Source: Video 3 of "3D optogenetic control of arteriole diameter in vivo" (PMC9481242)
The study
The authors express the red-shifted, light-activated depolarizing channel ReaChR (tagged with mCitrine) in the mural cells of brain vessels (smooth muscle cells and pericytes; PDGFRβ-Cre x floxed ReaChR mice). They stimulate with light and follow the vessels by two-photon imaging through a cranial window over visual cortex.

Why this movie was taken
It tests repeated full-field stimulation of a penetrating arteriole 100 µm below the surface, the same vessel as in Video 2. A 594 nm LED gives 10 trains, each of 5 pulses of 100 ms with 100 ms between pulses; trains start 4 s apart. Single grayscale panel; the bright signal is a fluorescent dextran in the blood, so it shows the vessel lumen (which dye is not stated for this movie). The image darkens briefly at each stimulation because shutters protect the detectors. Field about 378 µm wide (given for Video 2); playback 4x real time; no printed clock or scale bar. The paper does not say which profile in the frame is the arteriole.

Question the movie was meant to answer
Does the vessel's diameter change with repeated light trains, and how does it behave between trains and afterwards?

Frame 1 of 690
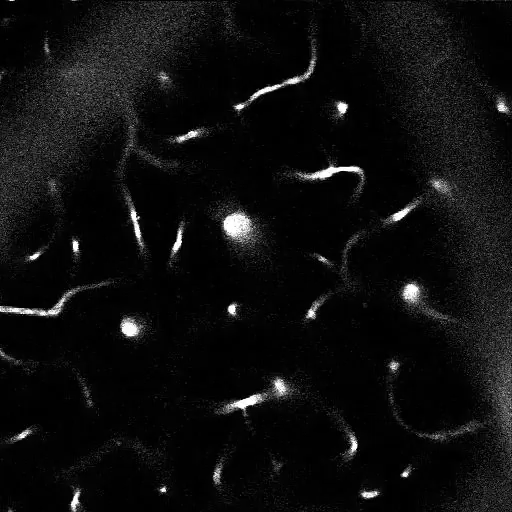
This is the blood supply of the upper visual cortex, cut across at 100 µm depth. Penetrating arterioles carry blood down from the pial surface into a capillary mesh, and ascending venules return it. Dextran fills the plasma, so the frame shows lumens but not the walls around them. Vessels running vertically appear as round cross-sections, while capillaries, about 5 µm wide, appear as short curved segments where they pass through the focal plane.

Arteriolar smooth muscle wraps the lumen in rings and normally holds partial tone, set by membrane potential and calcium entry. Because resistance rises steeply as radius falls, small contractions can strongly limit downstream flow. Here the mural cells carry ReaChR, so light should depolarize them, probably opening voltage-gated calcium channels and driving actomyosin contraction. Repeated trains 4 s apart ask whether the muscle relaxes between contractions or whether tone accumulates.

The vessels appear to be at rest: lumens are open and dye-filled, with no shutter darkening. The largest round profile, near the centre, is roughly 20 µm across and is a plausible arteriole. Two smaller round profiles, about 13 µm, are other candidates. Lumen shape alone cannot separate arteriole from venule; a constriction to light would be better evidence.

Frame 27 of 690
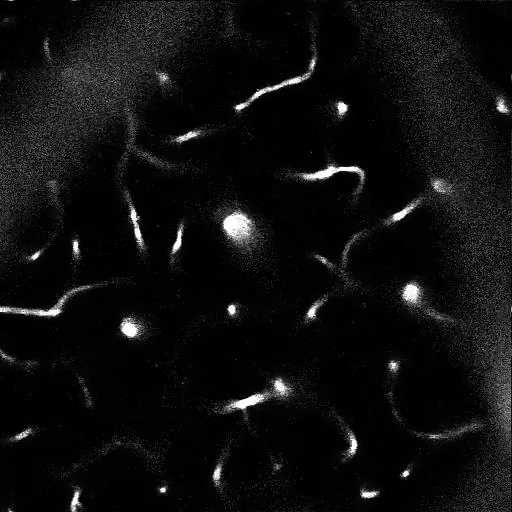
The vessels hold a steady resting calibre over this interval. The large central lumen stays about 20 µm across, the two smaller round ones stay near 13 µm, and no shutter darkening appears, so the light trains have probably not begun. In the candidate arteriole this fits smooth muscle at stable tone, with calcium entry and removal in balance. Any vasomotion, the slow spontaneous waxing and waning of arteriolar tone, is too small or too slow to see here. The mural cells also show no visible contraction from the imaging laser alone, although ReaChR could in principle be excited by two-photon light.

The faint capillaries flicker along their length with no lasting change in width, probably because dye-excluding red cells pass through and the tissue shifts slightly in depth. That gives a useful baseline: a real constriction would have to narrow a lumen beyond this flicker and persist over successive frames.

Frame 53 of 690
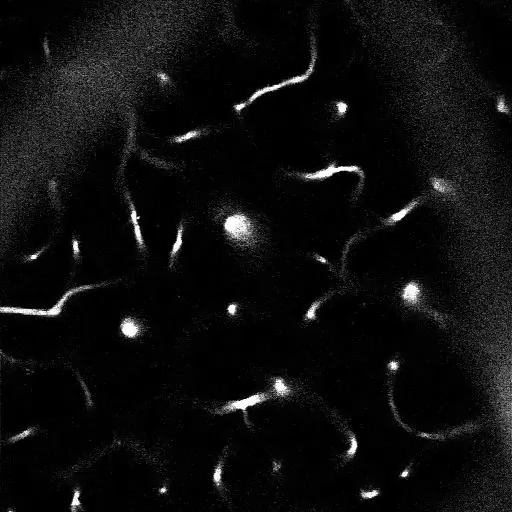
The smooth muscle around the large central vessel has begun to contract after the first light train. The shutter blackout covers about the last second of this interval. In the first clear image after it, which is the current frame, this lumen is about 18 µm across, against a steady 20 µm before the light. One of the two smaller round lumens, the one with a capillary leading off it, keeps its 13 µm and serves as a comparison within the same image: poor recovery of the detectors should have shrunk both. The other small round lumen is at most slightly narrower.

The timing suits electromechanical coupling. ReaChR opens within tens of milliseconds, but the muscle must then admit calcium, bind it to calmodulin, activate myosin light-chain kinase and phosphorylate myosin before the cell shortens. In mouse arteries carrying a related channelrhodopsin, light contracts the muscle largely through voltage-gated calcium channels (PMC5979753). About 0.9 s after light onset the contraction is probably still developing. A loss of 2 µm confined mainly to this vessel makes it a strong candidate for the arteriole.

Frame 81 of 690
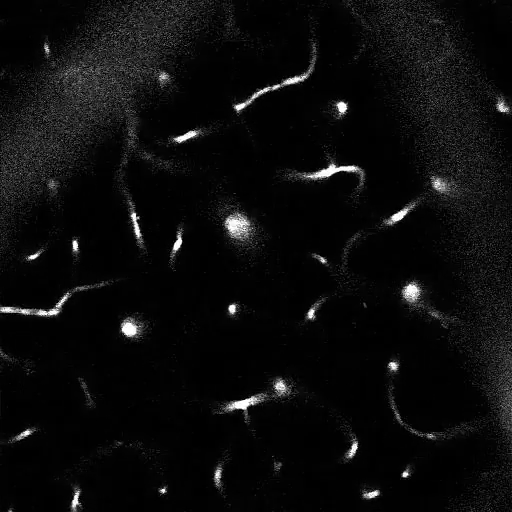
The central vessel's smooth muscle contracts fully to the first train and then partly relaxes. Its lumen narrows from 18 µm to about 15.7 µm, roughly 2.5 s after light onset, then reopens to about 17 µm just before the current frame. Measured from its 20 µm rest this is a constriction of about 20%, which by Poiseuille scaling would raise local resistance more than twofold; flow itself is not measured. This identifies the vessel as the probable penetrating arteriole.

A second lumen responds. The small round vessel without an attached capillary narrows from 12.8 to about 10.6 µm some 2 s after the light, and has regained its width by the end. It is probably another arteriole. The third round lumen, with a capillary leading off it, does not narrow, so the light acts on some vessels and not others.

Force peaks well after the light has ended, so it is probably set by calcium and phosphorylated myosin outlasting the channel current. The central arteriole has not recovered its resting width when all the vessels dim together in the current frame, as the second train begins.

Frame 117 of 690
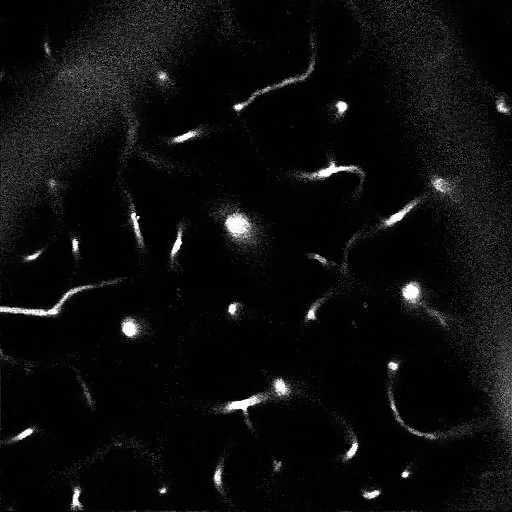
The central arteriole contracts to a second train and relaxes again. All the vessels dim early in the interval while the shutters act; when the signal returns its lumen is already near 16 µm, reaches about 14.3 µm 1.5-2 s after light onset, and reopens to about 17.5 µm by the current frame. The smaller round vessel that responded before narrows again, more weakly this time, from about 12.5-13 to 11.7 µm. The third round lumen stays near 13.5 µm, so neither the shutters nor a general loss of signal explains the change.

The second contraction goes deeper than the first, because it starts from a muscle that had not fully relaxed. The lumen returns to about the width it had before this train, not to its 20 µm rest. Some force therefore seems to carry over: 4 s is probably too short for myosin phosphatase to undo all the phosphorylation left by a train, even though calcium has mostly been cleared.

The capillaries stay dye-filled with no clear narrowing. Some are fading while others brighten, so the tissue may be moving slightly in depth.

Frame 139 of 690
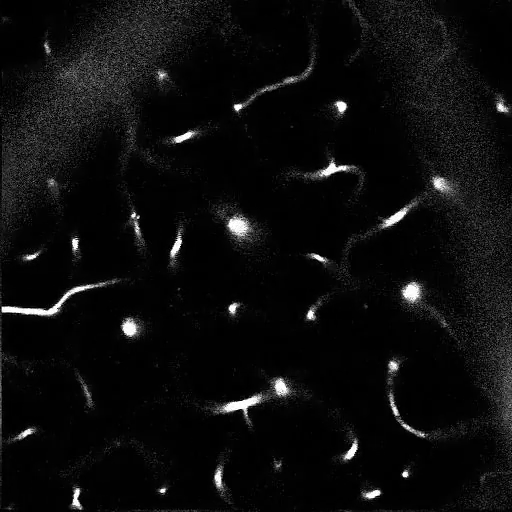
The central arteriole contracts to a third train. Its lumen falls from about 17.4 µm before the light to 14.1 µm some 1.5 s after light onset, a loss of nearly 20%, and is still near 14.6 µm in the current frame. The smaller responding vessel narrows with it, from about 12 to 10.5 µm, and is already reopening. The round lumen with the attached capillary is unchanged at 13-13.5 µm.

The narrowest width is about the same as after the second train, so the extra narrowing that followed the first train has not grown much. Calcium entering with each train and force lost between trains may be reaching a balance, with the muscle cycling around a new, narrower operating width.

The two responding vessels differ in pace: the small one begins to relax while the central one is still held. Its muscle layer may be thinner or clear calcium faster, though this is a guess.

One long capillary has lost more than half of its dye brightness since the start while others have brightened, none with a clear change of width. That pattern suggests a shift in depth rather than pericyte contraction.

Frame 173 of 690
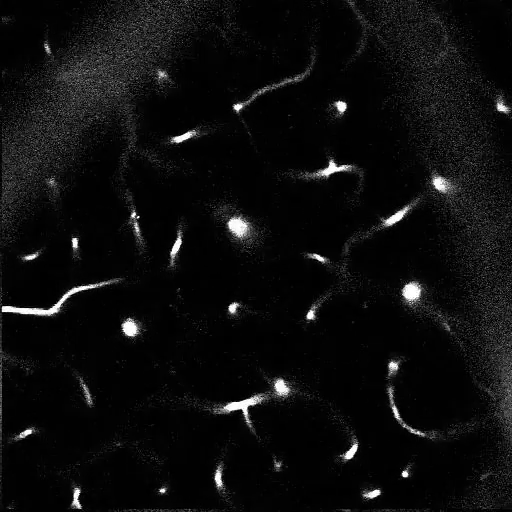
The central arteriole relaxes from the third train and contracts to a fourth. Its lumen widens from about 14.6 to 17.2 µm before the light; after the shared dimming it is near 15 µm, and it has fallen to about 14.3 µm in the current frame, 2 s after light onset. The smaller responding vessel follows the same cycle, reopening to 12.7 µm and narrowing to about 11.8 µm. The round lumen with the attached capillary stays at 13.3-13.5 µm through both phases.

The muscle relaxes substantially within each gap, as calcium is pumped out and myosin phosphatase removes force. It does not relax completely: both extremes repeat those of the previous cycle, 17 and 14 µm, and both lie below the 20 µm rest. Tone has thus been raised since the first train and is now being held at a roughly steady level rather than growing with every train.

Capillaries regain their signal at broadly unchanged width, giving no sign of pericyte constriction, although changes below about 1 µm would be missed.

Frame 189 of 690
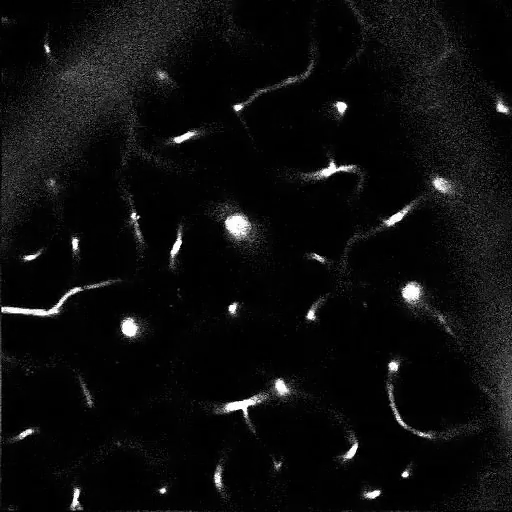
The smooth muscle of both responding vessels is relaxing after the fourth train. The central lumen widens steadily from about 14.4 to 17.3 µm, and the smaller one from about 11.9 to 12.8 µm, while the round lumen with the attached capillary holds at 13.5 µm. A gradual opening of two separate vessels, with a third unmoved, is what release of active force should look like.

The reopening begins about 2 s after light onset and takes under 2 s, almost filling what remains of the gap. In other cells ReaChR current decays with a time constant near 150 ms (PMC5090658), so channel closure cannot set this pace. Repolarization probably ends calcium entry quickly; pumps then clear the calcium, myosin phosphatase removes force, and blood pressure pushes the slackening wall outward.

The smaller vessel returns to its resting width, but the central one again stops about 3 µm short of its own. Either its muscle keeps some phosphorylated myosin between trains, or part of the shortfall is a slow shift of the imaged depth along this slightly oblique vessel.

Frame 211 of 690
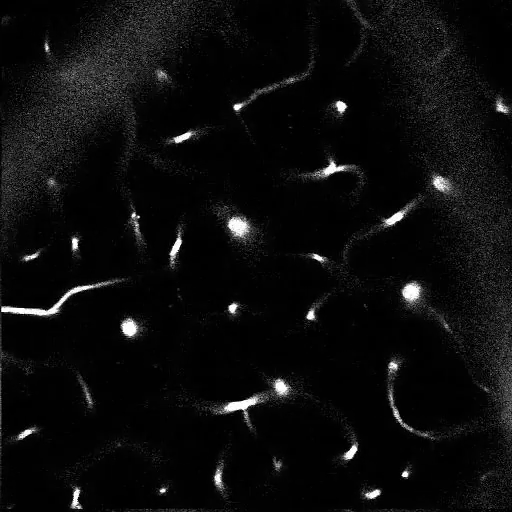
The smooth muscle of the central arteriole has contracted again, to a fifth train. When the dye signal returns, about 0.7 s after light onset, its lumen is already near 15.5 µm, against 17.3 µm before the light; it goes on narrowing to about 14.3 µm by 1.7 s and is still there in the current frame. The smaller responding vessel narrows from about 12.8 to 11.5 µm, starting later, and is already reopening. The round lumen with the attached capillary keeps its 13.4 µm.

The arteriole therefore contracts in two parts, one during the light and another after it has ended. ReaChR should have closed by then, so the later part probably reflects calcium already inside the cell and myosin still being phosphorylated. The 17% loss of width would about double local resistance by Poiseuille scaling, and relative to rest the resistance would be nearly four times higher, although flow is not measured.

The narrowest width matches the previous three trains, so the response shows no fatigue. Capillaries show no clear constriction.

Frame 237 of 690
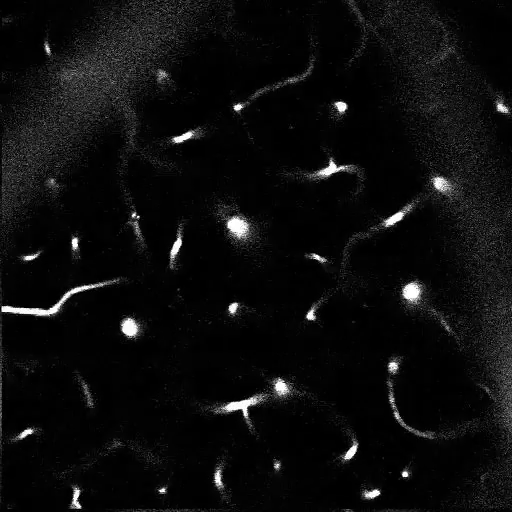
The central arteriole has gone through another full cycle, relaxing after the fifth train and contracting to a sixth. Its lumen widens from about 14.5 to 16.8 µm before the light and is back near 14.9 µm in the current frame, 0.9 s after light onset. The smaller responding vessel reopens from 11.6 µm to about 13 µm, but has lost only about 0.5 µm so far, so its contraction lags behind that of the central vessel. The round lumen with the attached capillary is unchanged.

The two phases differ in speed. Much of the narrowing is complete within a second of the light, whereas reopening begins only about 2 s after it and then takes more than a second. Depolarization probably admits calcium and drives myosin phosphorylation quickly, while relaxation must wait for calcium removal and dephosphorylation.

The lumen reopened slightly less far than in the previous gap. The difference, about 0.5 µm, is small, but it would fit a slow rise in residual tone or a gradual change in the depth imaged. Neighbouring capillaries continue to fade or brighten without clear narrowing.

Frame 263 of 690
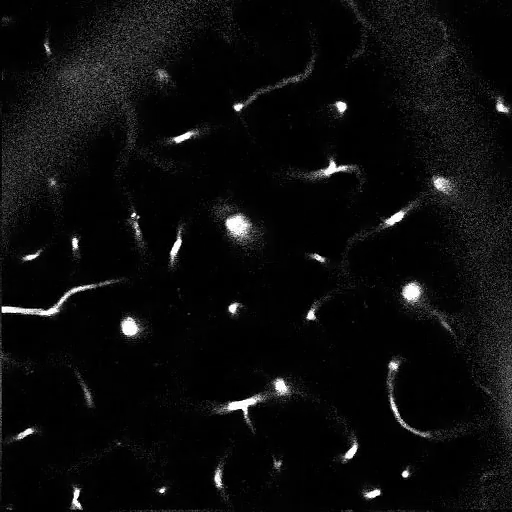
The smooth muscle of the central arteriole reaches its peak contraction after the sixth train and then relaxes; no new train falls in this interval. Its lumen dips to about 14.4 µm and then widens to about 16.5 µm, close to the 16.8 µm it had before that train. The smaller responding vessel dips to 11.8 µm and is back at about 13 µm sooner, while the round lumen with the attached capillary holds its width. Reopening of the central vessel takes some 2 s.

The faint dye halo around this lumen broadens as it opens. The muscle may be slackening along a length of the vessel above and below the focal plane, although a small depth shift could contribute.

ReaChR should already be closed, so the pace is probably set by calcium removal and myosin dephosphorylation, with blood pressure stretching the wall. Recovery is nearly complete relative to the last gap but remains about 3.5 µm short of rest, so the muscle keeps a raised tone that each train tops up. No capillary visibly constricts.

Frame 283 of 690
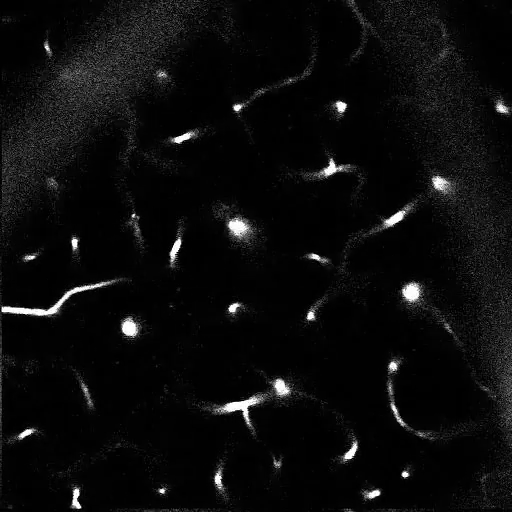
The smooth muscle of the central arteriole has contracted again, to a seventh train. When the dye signal returns, 0.9 s after light onset, its lumen is near 14.4 µm, against 16.5 µm before the light; it reaches about 13.7 µm at 1.5 s and is still about as narrow in the current frame, 2 s after onset. The smaller responding vessel narrows from about 13.1 to 11.6 µm and is starting to reopen. The round lumen with the attached capillary keeps its 13.4 µm. Force again outlasts the channel current, probably while calcium is cleared and myosin dephosphorylated.

The contraction is about as deep as before in proportion, 17%, so the muscle is not tiring. Both the starting and the narrowest widths are now slightly smaller than for the earlier trains, which suggests a modest build-up of residual tone.

The capillaries are also changing slowly: some have almost faded out while others have brightened, without a matching change of width. The tissue is probably shifting slightly in depth, which could account for part of the slow drift in lumen size. It is unlikely to explain the quick narrowing after each train, since the third round lumen does not follow.

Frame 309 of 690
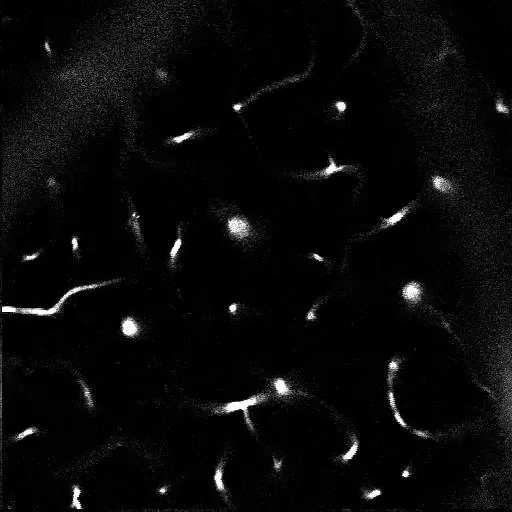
The smooth muscle of the central arteriole relaxes from the seventh train, then receives an eighth at the end of the interval. Before the light its lumen widens from about 13.8 to 16.2 µm, and the smaller responding vessel from about 12 to more than 13 µm, while the round lumen with the attached capillary keeps its calibre. The recovery again fills most of the gap, as expected if calcium removal and myosin dephosphorylation set the pace.

The smaller vessel regains its full resting width, but the central one remains about 4 µm short. The two therefore differ in how much force they carry over from train to train; the central muscle may clear calcium or dephosphorylate myosin more slowly, although a shift of the imaged depth could add to its shortfall.

All the vessels then dim together. In the current frame, 0.7 s after light onset, the signal is only partly back and grainy. The central core, about 14.5 µm across, could be an early contraction, but its width cannot be judged reliably yet.

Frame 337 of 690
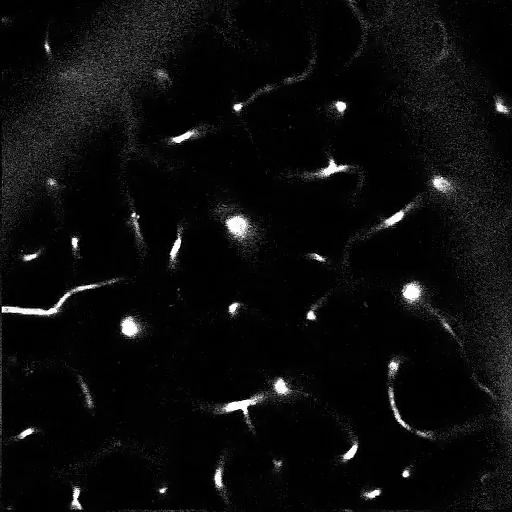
The smooth muscle of the central arteriole holds its contraction to the eighth train and then relaxes. Once the dye signal is back its lumen is about 14.4 µm across, against 16.2 µm before the light; it stays near 14.2 µm until about 2 s after light onset and reaches roughly 15.5 µm by the current frame. The smaller responding vessel narrows to 11.8 µm and reopens to about 13 µm, while the round lumen with the attached capillary does not narrow. Both responses therefore repeat those to earlier trains, confirming an eighth contraction.

Only about 0.3 s of the gap remains, so the central arteriole will not regain its previous width before the next train is due. Residual tone is probably still rising slightly: more myosin stays phosphorylated at the end of each gap than at the end of the one before. The slow depth shift suggested by the capillaries could contribute.

Capillaries stay visible without clear narrowing, so pericyte constriction is not evident.

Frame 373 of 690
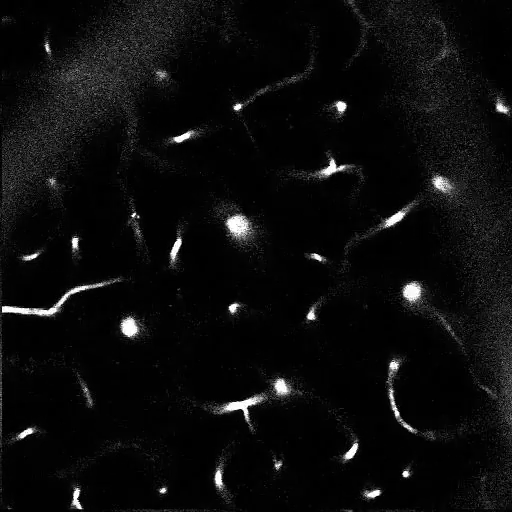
The smooth muscle of the central arteriole contracts to a ninth train and is well into relaxing. The shared dimming comes early in the interval. When the dye signal returns its lumen is about 14.2 µm across; it reaches 13.8 µm about 1.5 s after light onset, then widens to about 15.7 µm by the current frame, nearly 4 s after the light began. The smaller responding vessel narrows from 13.1 to 11.5 µm and reopens fully, while the round lumen with the attached capillary keeps its calibre.

The central lumen returns to about the width it had before this train, 15.5 µm, so tone hardly rose over this cycle. Compared with the second to fifth trains, however, it now works between 14 and 15.7 µm rather than between 14 and 17 µm. The swing is smaller mainly because the muscle relaxes less between trains, not because it contracts less far; that is what residual force should do, rather than fatigue.

Some capillaries have nearly faded out and others brightened, again without clear loss of width.

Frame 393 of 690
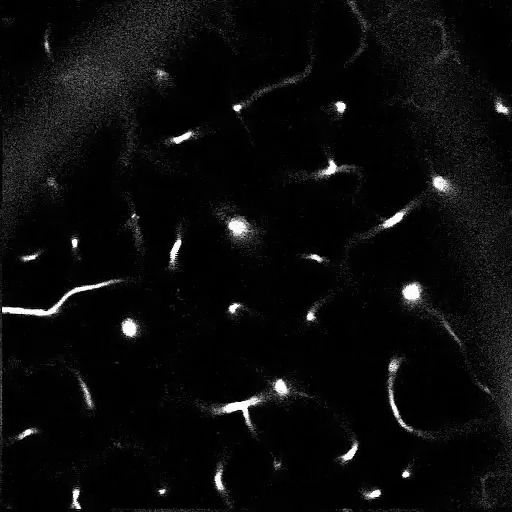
The smooth muscle of the central arteriole has contracted to the tenth light train, which should be the last. All the vessels dim together on schedule. Once the dye signal is back its lumen is about 14 µm across, against 15.7 µm just before the light; it narrows further to about 13.3 µm, its smallest so far, and is still below 14 µm in the current frame, 2 s after light onset. The smaller responding vessel narrows from 13 to 11.7 µm, and the round lumen with the attached capillary is unchanged at 13.4 µm.

The muscle still responds to the tenth depolarization, so fatigue is not evident. The arteriole is now about a third narrower than at rest, against about 20% at the peak of the first response, so successive contractions have built on incomplete relaxation. Lingering myosin phosphorylation is the likely reason, while the slow depth shift seen in the capillaries may exaggerate it.

If no further train follows, the lumen should show whether this raised tone drains away or persists. Capillaries show no clear constriction.

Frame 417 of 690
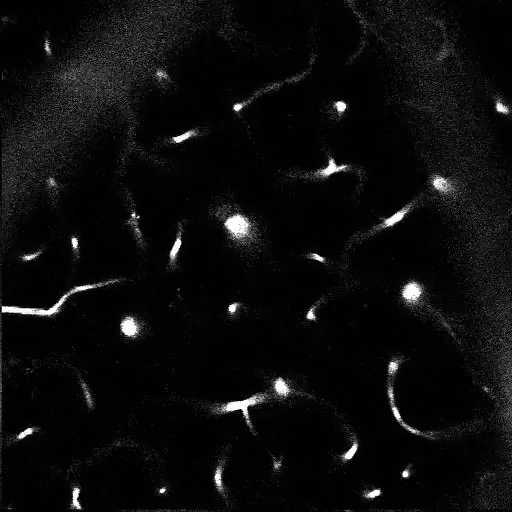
The smooth muscle of both responding vessels is relaxing after the tenth train. The central lumen widens from about 13.7 to 16.8 µm, most of it within 2 s, and its dye halo broadens. The smaller vessel is back at 13 µm within the first second. The round lumen with the attached capillary keeps its calibre. Membrane repolarization has probably cut calcium entry, leaving pumps and myosin phosphatase to remove force while blood pressure stretches the wall.

The central lumen now exceeds the 15.7 µm it had before the tenth train, because no new train interrupts the relaxation: an eleventh would have been due just before the current frame, and no shared dimming has appeared. Having been released for longer than 4 s, the muscle is unloading some of the tone that had carried over.

It is still about 3 µm short of its 20 µm rest, and the widening has slowed. A fast phase of relaxation appears to be over, leaving a remainder that is either slowly decaying force or a slow shift in the depth imaged. Faint capillaries show no lasting narrowing.

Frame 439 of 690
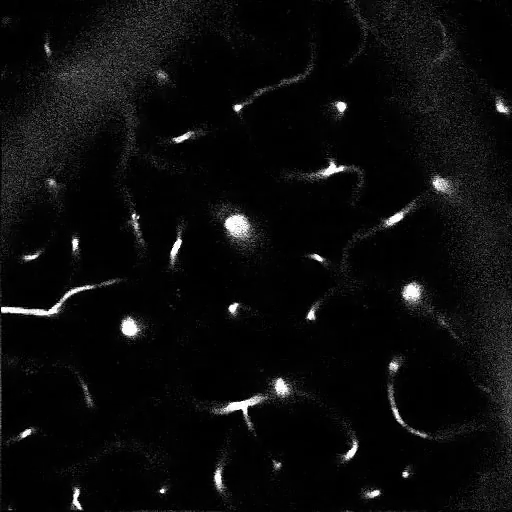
The smooth muscle around the central vessel is settling slowly, because light stimulation has ended. The eleventh train is overdue by more than 2 s and no shared dimming appears, which supports a count of ten trains.

Without another depolarization neither responding vessel narrows again. The central lumen holds at about 17 µm, perhaps edging up to 17.4 µm, and the smaller one stays at its resting 13 µm. The missing narrowing acts as a control: the contractions followed the light rather than an independent rhythm in the vessels.

The central lumen remains about 3 µm below its resting width some 6-7 s after the last train, and its recovery is now slow. Calcium has probably returned close to its resting level, while a fraction of myosin stays phosphorylated or a slow calcium-sensitizing pathway holds force. The capillary pattern has also not yet returned to its resting state, so a residual depth shift remains an alternative for part of the shortfall. Capillaries stay patchily filled without clear narrowing.

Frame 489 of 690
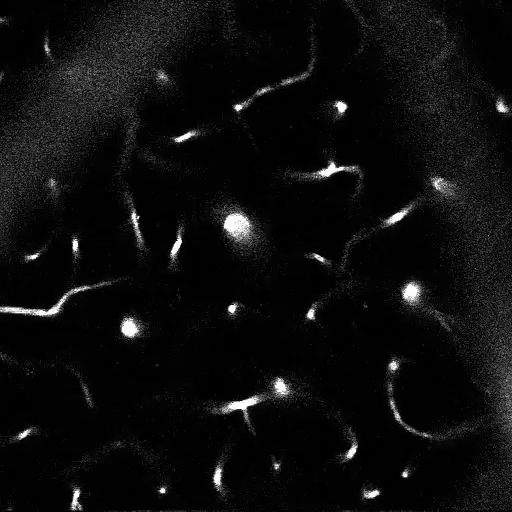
The smooth muscle around the central vessel is still relaxing, slowly. Over roughly 5 s its lumen creeps from about 17.4 to 18.6 µm with no shared dimming or renewed narrowing, leaving it about 1.5 µm below its width before stimulation some 12 s after the tenth train. The smaller responding vessel stays near 13 µm, as it has since shortly after the last train.

This confirms two phases of recovery in the central arteriole, a fast one lasting 2-3 s after each train and a slow one lasting many seconds. The slow phase is probably the release of tone carried over through the series, as myosin phosphatase removes the last force once calcium has fallen. The ten contractions have therefore left a constriction that outlasts the light, though a shrinking one.

The branched capillary beside the arteriole becomes easier to trace and others dim, reversing their drift during stimulation. The tissue is probably returning to its original depth, which could add to the apparent widening. No clear capillary width change accompanies it, so pericyte constriction remains unseen.

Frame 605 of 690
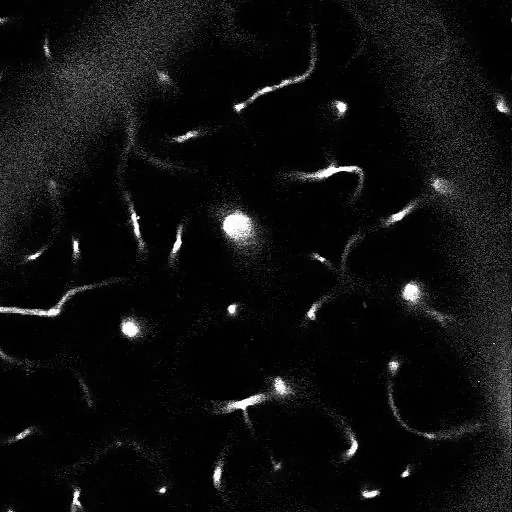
The smooth muscle around the central arteriole has finished relaxing. Over this interval, about 13 s, its lumen widens gradually from roughly 18.5 to 21 µm with no shared dimming and no new constriction, so it regains the 20 µm it had before stimulation about 20 s after the tenth train and now slightly exceeds it. The two smaller round lumens stay at 12-13 µm.

The residual tone carried through the train series therefore proves reversible. Calcium entry and removal, and myosin phosphorylation and dephosphorylation, are probably back in balance. The small excess, under 1 µm, could be a mild dilation as the tissue recovers from reduced supply, but it could also be a slightly different depth along the vessel. There is no delayed constriction, nor dye leaking from the vessel, as wall damage might produce.

Several capillaries, including the branched one beside the arteriole, have regained most of their original brightness, while others have faded back, without clear change of width. Return of the tissue to its first depth explains this better than pericyte relaxation.

